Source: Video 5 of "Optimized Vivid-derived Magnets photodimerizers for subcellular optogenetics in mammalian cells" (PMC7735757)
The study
The authors engineer a pair of small proteins (eMags) meant to bind each other under blue light, and test them in cultured mammalian cells for recruiting proteins to organelles and membranes and for linking organelles.

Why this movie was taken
It tests the fast variant (eMagF) at the plasma membrane. A mouse primary hippocampal neuron, 7 days in vitro, expresses three constructs: a plasma-membrane bait (eMagAF-EGFP-PM), a soluble prey carrying the OCRL inositol 5-phosphatase domain, which dephosphorylates PI(4,5)P2 (mCherry-eMagBF-5-phosphatase), and iRFP-PH-PLCδ, a probe that binds PI(4,5)P2. Only the iRFP probe is labelled in the frames (single grey panel). Spinning-disk confocal, 37°C. The cell receives several periods of blue light (488 nm; 200 ms pulses at 0.5 Hz according to the figure legend); their exact times in this movie are not given. Printed clock 0 to 728 s; about 2.7 s per distinct frame if evenly spaced (inferred). Scale bar 5 µm.

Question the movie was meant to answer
Does the distribution of the PI(4,5)P2 probe change over the course of the blue-light treatment, and if so where, when and how fast?

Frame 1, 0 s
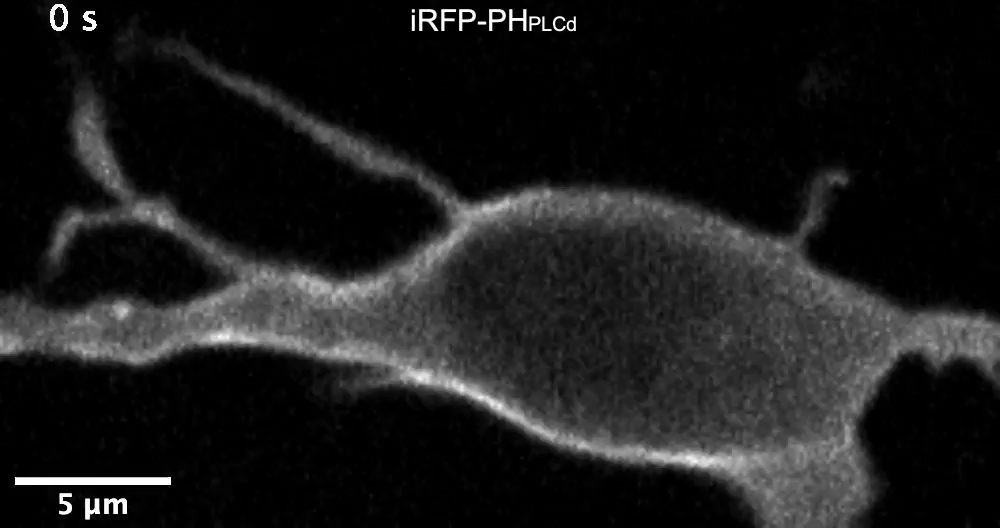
This young hippocampal neuron keeps PI(4,5)P2 in the inner leaflet of its plasma membrane, where lipid kinases make it and phosphatases and phospholipase C consume it. The lipid helps anchor actin regulators and endocytic adaptors and tunes many ion channels. The PH domain of PLCδ binds its headgroup reversibly, so the iRFP probe divides between membrane and cytosol according to how much PI(4,5)P2 is available. The experiment adds a switch: blue light should make the soluble eMagBF-5-phosphatase bind the eMagAF bait at the membrane, where it can convert PI(4,5)P2 to PI4P. In the dark the pair should separate, letting the kinases rebuild the pool.

At 0 s the membrane holds substantial PI(4,5)P2: the probe forms a sharp rim along one flank of the soma and into the thick neurite, and also lines the thin processes. The opposite flank has a weaker, broader rim, probably because the membrane there slopes through the optical section rather than because it has less lipid. Some probe is free in the cytosol. The large dim region filling much of the soma probably contains the nucleus, but the cytosol beside it holds so little probe that the nuclear edge is hard to place. This looks like a resting, undepleted state, although a single frame cannot exclude slight phosphatase activity before illumination.

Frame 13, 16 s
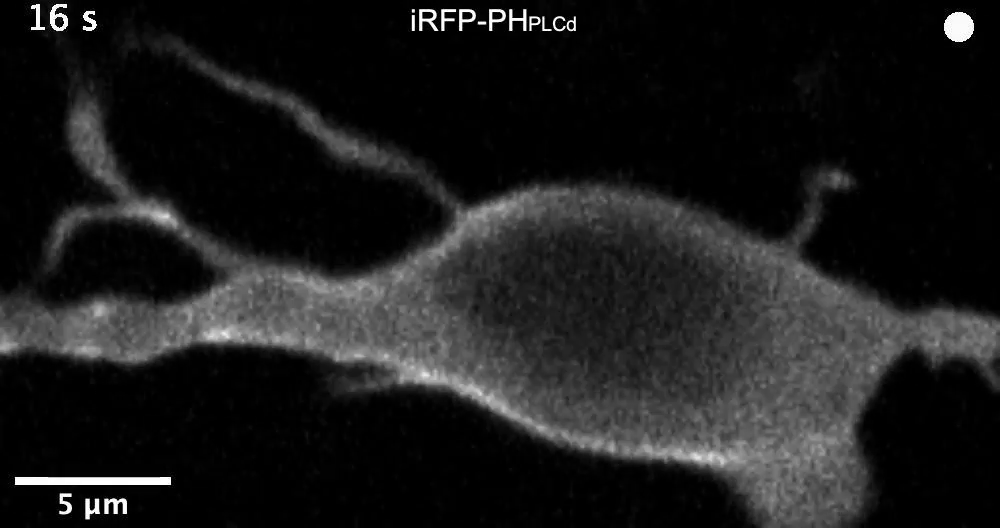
The neuron has begun to lose PI(4,5)P2 from its plasma membrane, and the probe is moving into the cytosol. Through 10 s the rim changed little, which supports reading the start as a resting baseline. A dot, probably marking blue light, first appears at 12 s, and through 14 s the rim is at most slightly weaker. By 16 s the rim is clearly dimmer along both flanks of the soma, while the cytosol of the soma and thick neurite has brightened. This opposite change indicates release of probe rather than bleaching.

The likely cause is recruited 5-phosphatase removing the 5-phosphate faster than kinases replace it, so PH domains unbind and find fewer sites to rebind. Phospholipase C could look similar, but the timing favours the phosphatase. A rim persists, so depletion is still partial. The dim interior now stands out against brighter cytosol, supporting its identity as the nucleus, which released probe has not visibly filled.

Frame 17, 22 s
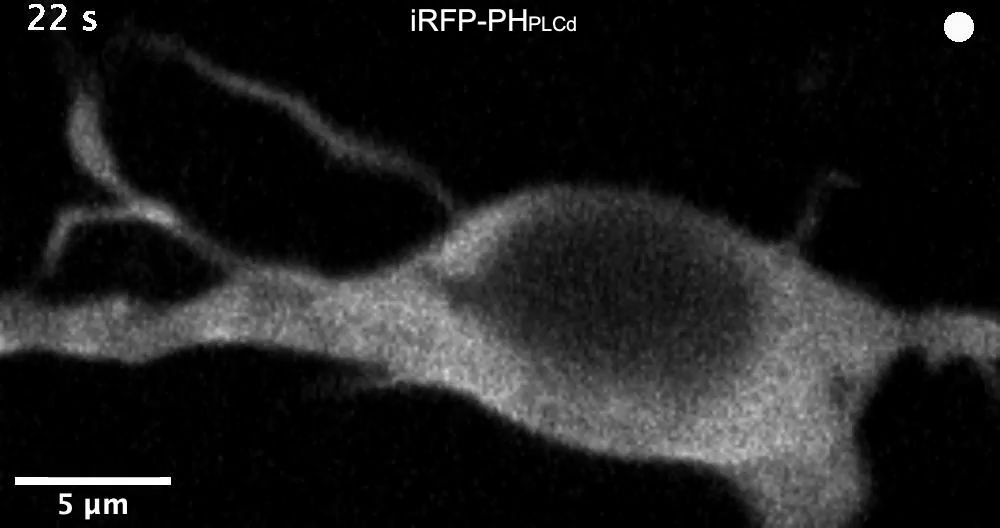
The soma has now lost nearly all the PI(4,5)P2 this probe can detect, about 10 s after the light marker appeared at 12 s. The rim fades progressively: it is still distinct along the lower flank at 18 s, patchy at 20 s and no longer separable from the bright cytosol by 22 s. Recruited 5-phosphatase is probably outpacing the kinases across the whole soma and thick neurite. Some lipid may remain below the level that holds enough PH domain to form a rim.

The short, thin process on the upper flank dims by more than half. With much membrane and little cytosol, it probably carried mostly bound probe, which can diffuse into the soma once released. A thicker branch stays as bright as before, so depletion there is harder to judge.

The nucleus stands out more sharply, mainly because the cytosol around it has brightened. That brightening also shows that the nucleus fills less of the soma than the dim region did at rest, part of which was probe-poor cytosol. Only the side of the nucleus nearest the upper flank darkens slightly, perhaps because membrane above and below it lost probe; its centre does not darken. Released probe shows no clear nuclear entry yet.

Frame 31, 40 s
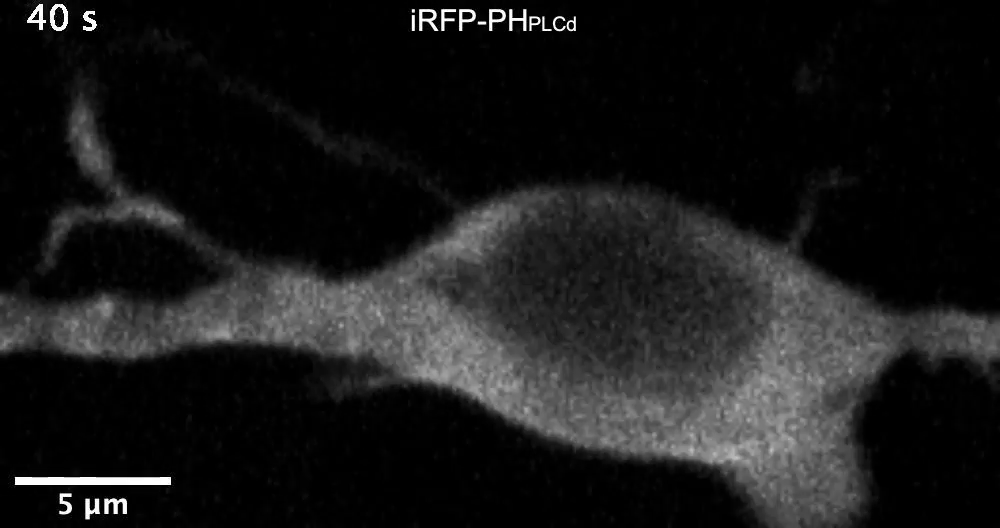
The neuron stays depleted of detectable PI(4,5)P2 through the rest of this light period, suggesting that recruited phosphatase keeps ahead of resynthesis. No clear rim returns around the soma or thick neurite through 34 s. The light marker is gone by 38 s, but at 40 s the soma still has no convincing rim. That is expected: the eMagF pair must first separate, then kinases must rebuild the lipid.

The long, thin process on the upper flank keeps losing probe after the soma's rim has gone, fading gradually until barely visible at 40 s. Freed PH domain probably takes longer to diffuse out along this narrow path, although slight defocus could contribute. The short process and a small projection beneath the soma look slightly clearer at 38–40 s, perhaps the first rebinding where membrane dominates, but the change is too small to be sure. The cytosol is also slightly dimmer, which could reflect early rebinding or bleaching. The nucleus remains dark.

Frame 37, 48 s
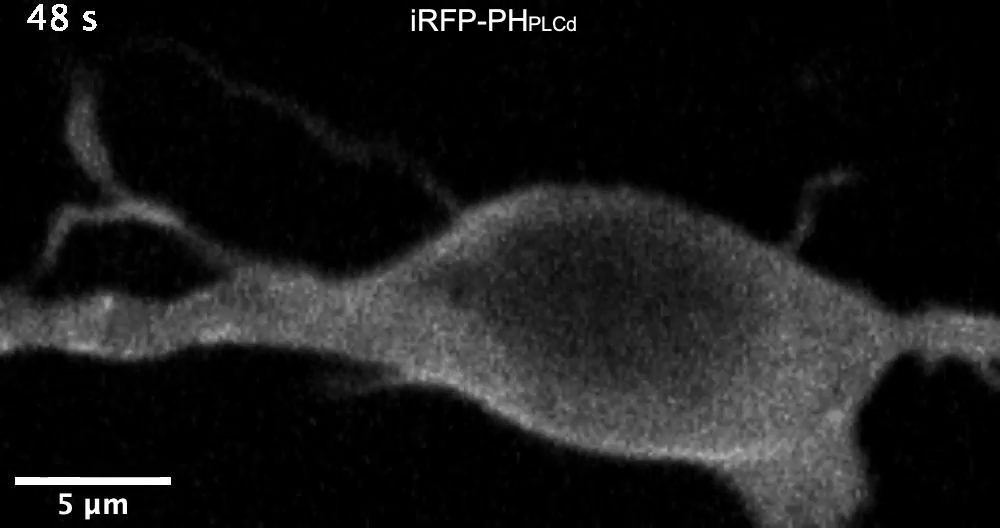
The neuron is starting to rebuild its plasma-membrane PI(4,5)P2, and PH domain is moving back from the cytosol. A thin rim is hinted at along the lower flank of the soma at 42 s, is clearer by 44–46 s and is nearly continuous at 48 s, while the cytosol dims steadily. Bleaching could contribute to the dimming but could not brighten the edge relative to the cytosol. The eMagF pair has probably separated enough in the dark for PI4P 5-kinases, which can reuse the PI4P left by the phosphatase, to outpace the remaining 5-phosphatase.

The rim is still much weaker than at rest, so recovery is partial about 12 s after the light marker went off at 36 s, and is slower than the loss. The short process is more distinct, which supports the earlier hint of rebinding where membrane dominates. The long thin process stays near its lowest level, so probe has not yet returned along it. The upper flank shows only a diffuse edge, probably because of its slope. The nucleus stands out less, mainly because the surrounding cytosol has lost probe.

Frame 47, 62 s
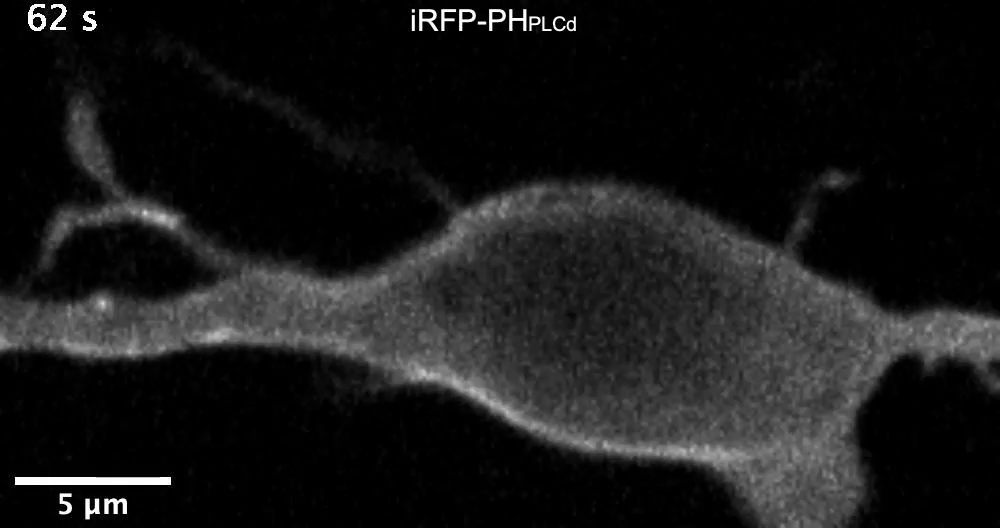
The neuron keeps rebuilding PI(4,5)P2 in the dark, and PH domain continues to leave the cytosol for the plasma membrane. The lower rim of the soma and thick neurite is already continuous at 50–52 s, then stands out more strongly by 58–62 s, mostly because the cytosol beside it keeps dimming, with a time constant near 14 s. With no light marker present, remaining eMagF pairs are probably still separating, so 5-kinases increasingly outpace the tethered phosphatase. Recovery is gradual and spans tens of seconds, whereas depletion took about 10 s. The rim is not yet as strong as at rest.

The upper flank now has a broader bright band, consistent with rebinding on sloping membrane, and the nearby branch also sharpens. The long thin process has barely gained signal since 48 s and remains far fainter than before the light. Probe may be slow to diffuse back along it, or it may lie partly out of focus. The nucleus contrasts less as cytosolic probe falls.

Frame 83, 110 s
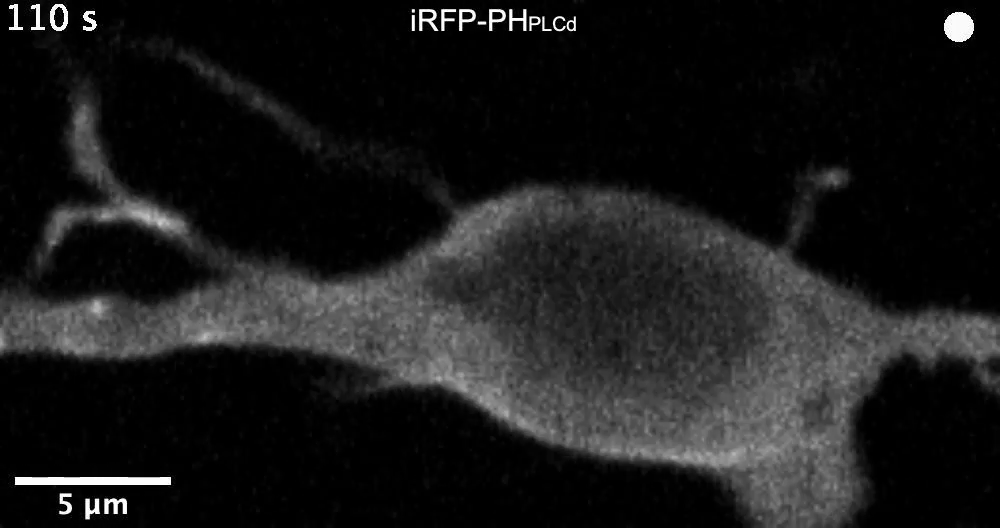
The neuron finishes most of its recovery in the dark, then loses PI(4,5)P2 again when the light marker returns. From 62 to about 80–86 s the lower rim sharpens as the cytosol dims further, and through 102 s it changes little, with about four-fifths of its starting contrast. Resynthesis and the remaining breakdown have therefore probably come close to balance. The long thin process also becomes gradually clearer, which fits slow return of PH domain along it.

The marker reappears at 104 s. The rim is little changed at 104–106 s, weaker at 108 s and largely lost in a brighter cytosol by 110 s, when only a remnant persists and the nucleus again stands out. Half of the cytosolic brightening comes about 6 s after the marker, as in the first round, so the eMagF pair separated enough in the dark to be triggered again. This repeat with the light strengthens the case for recruited 5-phosphatase over spontaneous phospholipase C activity. The thin processes still hold much of their probe, consistent with their membrane-rich geometry and, for the long one, slow diffusion out.

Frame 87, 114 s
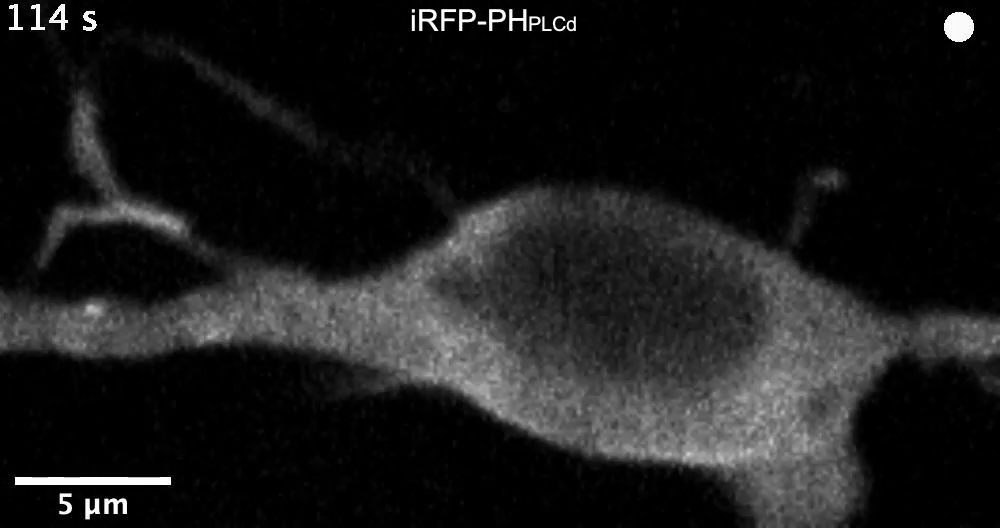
The neuron completes its second loss of detectable PI(4,5)P2 from the soma, as recruited 5-phosphatase probably keeps outpacing the kinases while the light marker is on. The remnant rim on the lower flank is still traceable at 110 s, patchy at 112 s and barely separable from the cytosol at 114 s, with only a faint trace near the base of the downward process. The released PH domain makes the perinuclear cytosol brighter. The nucleus looks more sharply bounded because of this brighter surround; its own signal does not fall.

The short process on the upper flank dims over the same few seconds, as in the first round, so its bound probe is probably being released and diffusing into the soma. The long process has faded more near the soma than farther out since the light came on, as expected if probe drains toward the soma along a narrow path. The thicker branch stays bright, leaving its lipid level uncertain. The second depletion therefore looks about as complete in the soma as the first.

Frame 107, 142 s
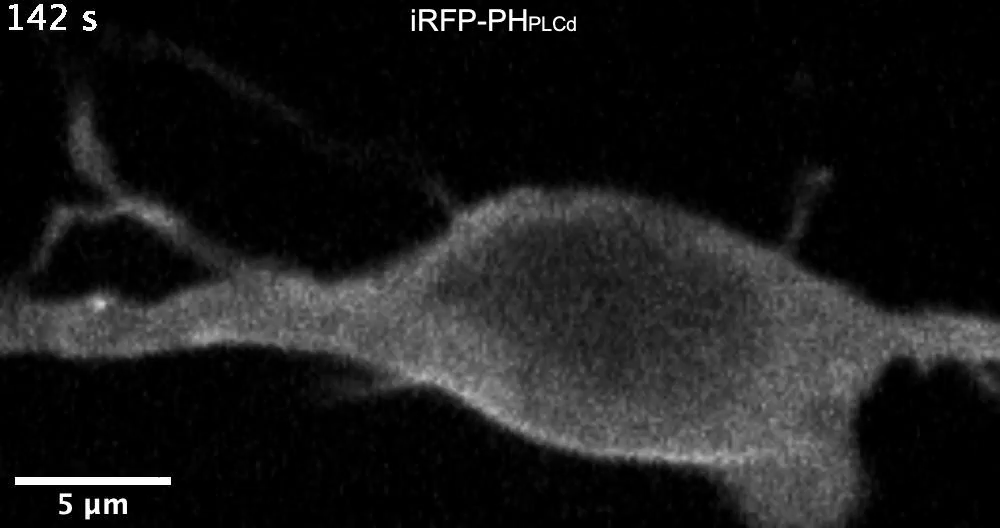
The neuron stays depleted until the second light period ends, then starts rebuilding PI(4,5)P2 again. With the marker still on at 118–126 s, the soma's lower rim disappears into bright cytosol. The marker is gone at 128 s, after about 24 s of light as in the first round, and there is still no convincing rim. A faint edge returns at 132 s, is clearer at 138 s and is nearly continuous along the soma and adjoining thick neurite at 142 s, while the cytosol dims and the nucleus contrasts less. PH domain is therefore rebinding, probably because eMagF pairs have separated and 5-kinases are again outpacing the phosphatase. This resembles the first round in order and pace, so the cell's capacity for resynthesis seems largely intact.

The short process is faintest around 130–134 s and sharper by 142 s. The long one loses about half of its outer signal by 130 s and is still at its low at 142 s, consistent with slow exchange along it. The thicker branch holds its signal to 122 s, then loses nearly a fifth by 130 s, suggesting that it too loses probe, only later, although defocus could contribute.

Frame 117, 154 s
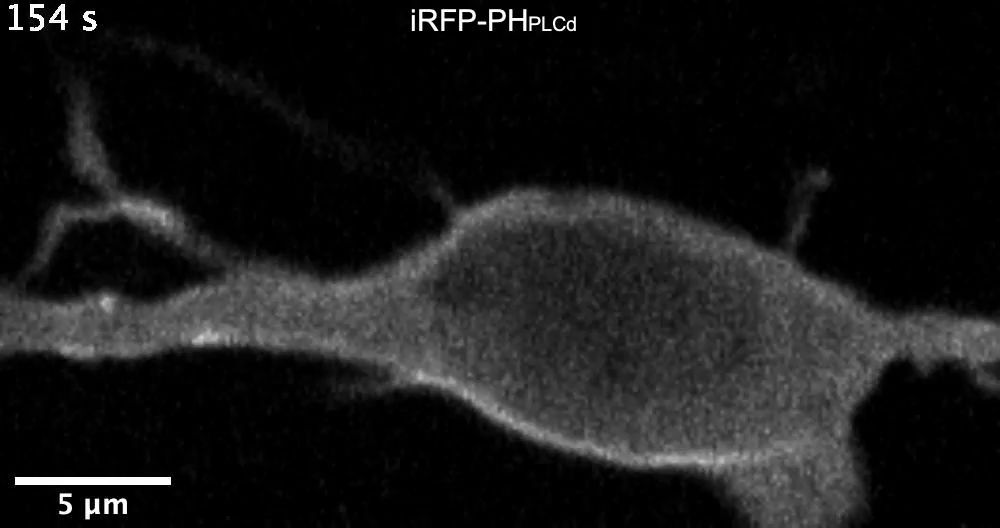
The neuron continues its second recovery, as 5-kinases probably rebuild PI(4,5)P2 faster than the remaining tethered phosphatase removes it. PH domain steadily leaves the cytosol for the plasma membrane: the soma's lower rim, nearly continuous at 142 s, becomes a sharp line by 150–154 s, while the perinuclear cytosol dims and the nucleus contrasts less with it. The upper flank also regains a broader edge, and the lower edge of the thick neurite shows brighter stretches, which could be local lipid enrichment or folded membrane.

About 26 s after the light marker was found gone, the rim looks similar to that at the same stage of the first round. Recovery therefore appears to keep its pace, with no obvious exhaustion of lipid precursor or probe.

The thicker branch now has crisper edges, as expected if probe is rebinding there, although a focus change could contribute. The long process remains faint, so its refilling still lags behind the soma.

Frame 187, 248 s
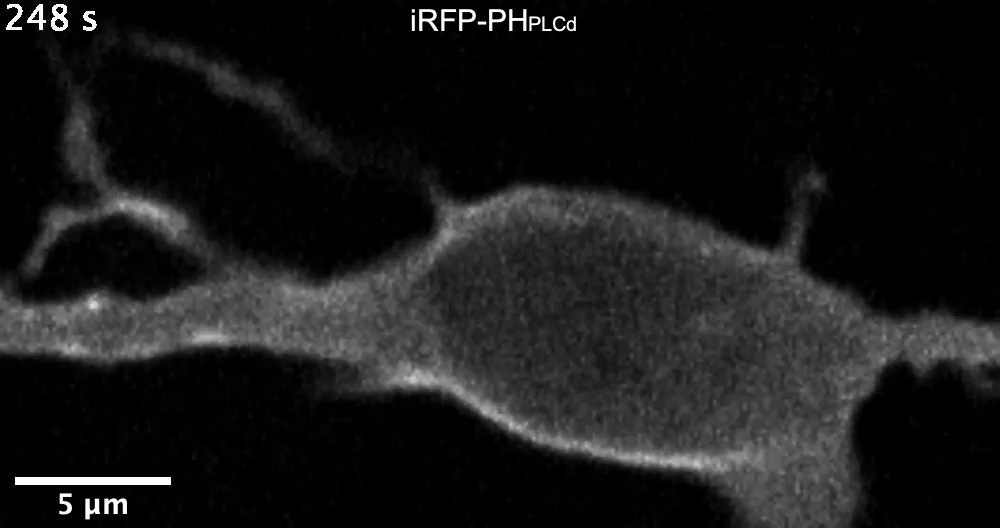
The neuron completes its second recovery and then holds its PI(4,5)P2 nearly steady in the dark, suggesting that synthesis by 5-kinases and breakdown are back in balance. The soma's lower rim strengthens until about 170–186 s and changes little afterwards, while the cytosol dims slightly further. Rebinding therefore slows to a plateau, with bleaching perhaps adding to the late dimming. No light marker or rim loss is seen in this interval, so the stable rim gives a dark control: depletion does not recur on its own, which again favours the light-recruited phosphatase.

The long process recovers later. It is faint at 154 s, clearer by 202–218 s and distinct along much of its length by 248 s, supporting slow return of PH domain along a narrow path, although refocusing could contribute. The small projection beneath the soma brightens at its base from about 186 s, perhaps through local lipid enrichment, but overlapping or folded membrane would look the same.

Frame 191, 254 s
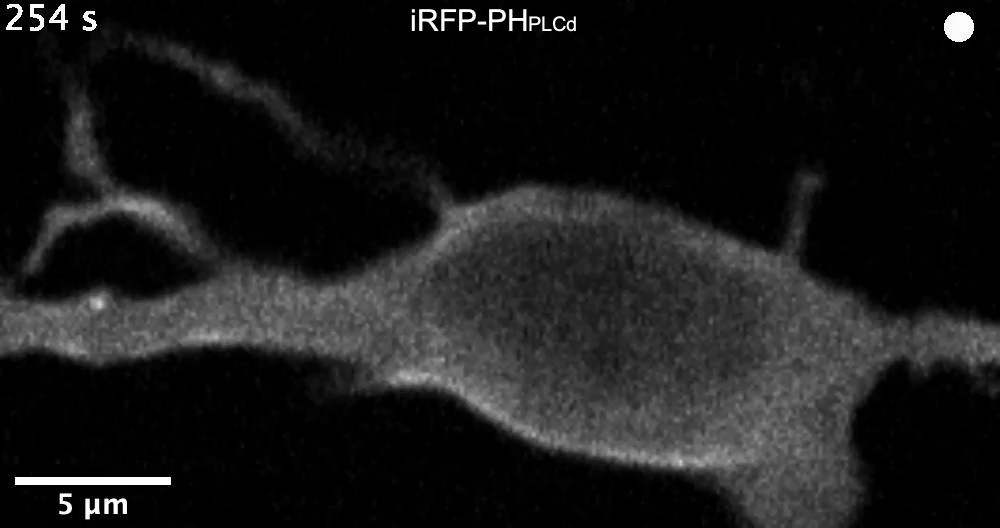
The neuron starts losing PI(4,5)P2 a third time as the light marker returns, so the switch still works after about two minutes in the dark. The soma's lower rim is strong at 250 s, weaker at 252 s when the marker is first present, and clearly dimmer but still continuous at 254 s. The perinuclear cytosol brightens over the same frames, pointing to release of PH domain rather than bleaching. Onset within a few seconds matches the first round, and probably reflects rapid recruitment of 5-phosphatase that outpaces the kinases.

The upper flank loses edge contrast too, and the bright stretches along the thick neurite fade, so the phosphatase probably reaches membrane there as well. The base of the small projection keeps the strongest remnant, perhaps because more membrane overlaps there. The long process has not visibly dimmed, in line with its slower exchange. The nucleus is more sharply outlined, with no sign of probe entering.

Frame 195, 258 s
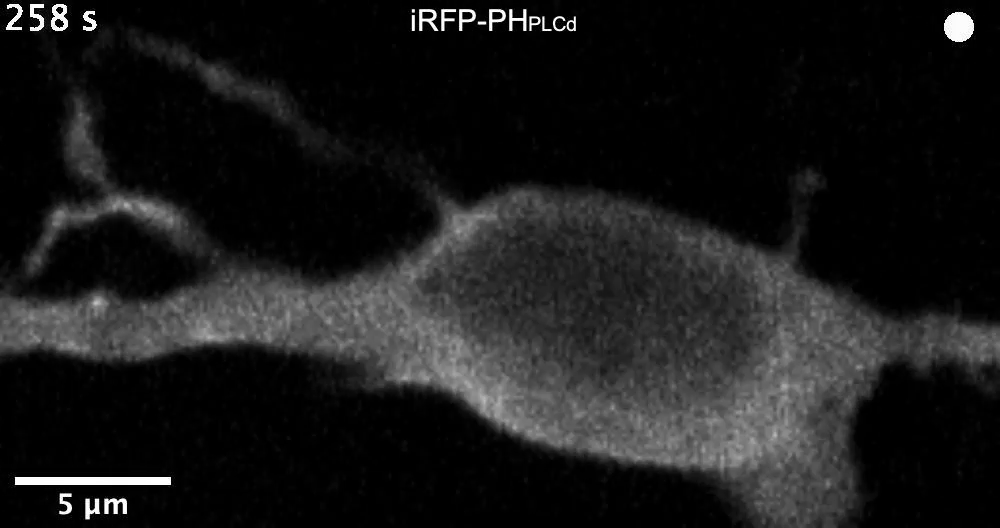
The neuron completes its third loss of detectable PI(4,5)P2 from the soma, about 6 s after the light marker appeared, as recruited 5-phosphatase probably continues to outpace the kinases. The soma's lower rim is still traceable at 256 s but merges into the brightened perinuclear cytosol by 258 s. This is if anything sooner than the roughly 10 s of the first round, although the 2 s frame spacing and uncertain light onset leave that difference small, so the switch shows no obvious fatigue.

The bright base of the small projection and the bright stretches along the thick neurite also fade into the cytosol. Their signal was therefore mostly releasable PH domain, although this does not separate lipid enrichment from folded membrane. The short process dims in parallel, while the long one fades only slightly and the thicker branch stays bright, again consistent with slower escape from narrow processes. The nucleus is more sharply bounded because the cytosol around it is brighter, not because it has itself become darker.

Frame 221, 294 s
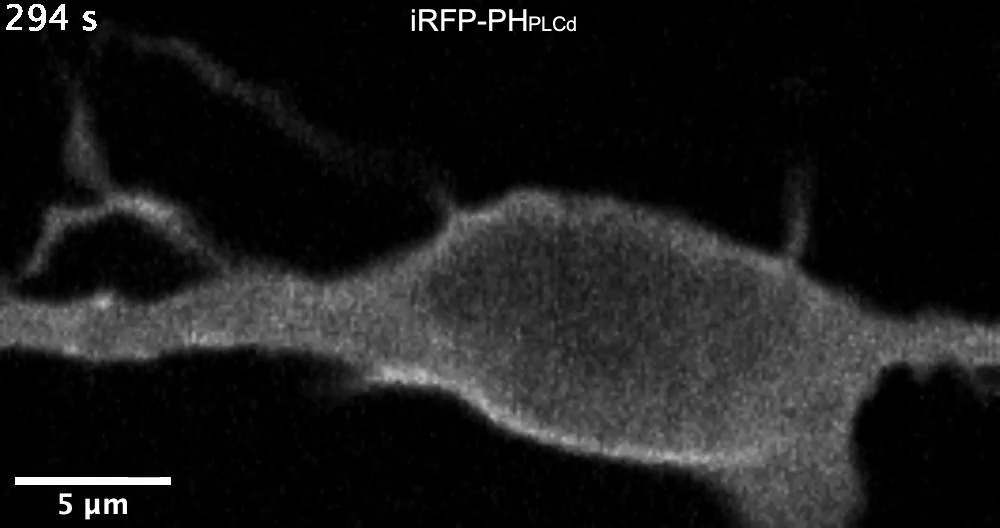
The neuron stays depleted until the third light period ends, then begins rebuilding its plasma-membrane PI(4,5)P2 for a third time. With the marker on at 264–274 s, the soma has no clear rim and the perinuclear cytosol is at its brightest. The marker is gone at 276 s, when the lower edge is at most hinted at. It is faintly visible at 282 s, nearly continuous at 288 s and sharp at 294 s, while the cytosol dims. As eMagF pairs probably separate, 5-kinases again overtake the remaining phosphatase, at a pace close to the earlier rounds.

The upper flank and the shaft of the short process also sharpen by 294 s. The long process and thicker branch fade through the light period, by about two-fifths and one-fifth, reach their low around 276–286 s and have hardly recovered by 294 s, in line with slower exchange, though defocus could contribute. The centre of the nucleus brightens slightly during the light and does not fall back as the cytosol clears. Slow entry of released probe would explain this, but a focus change or probe on membrane above and below could also contribute.

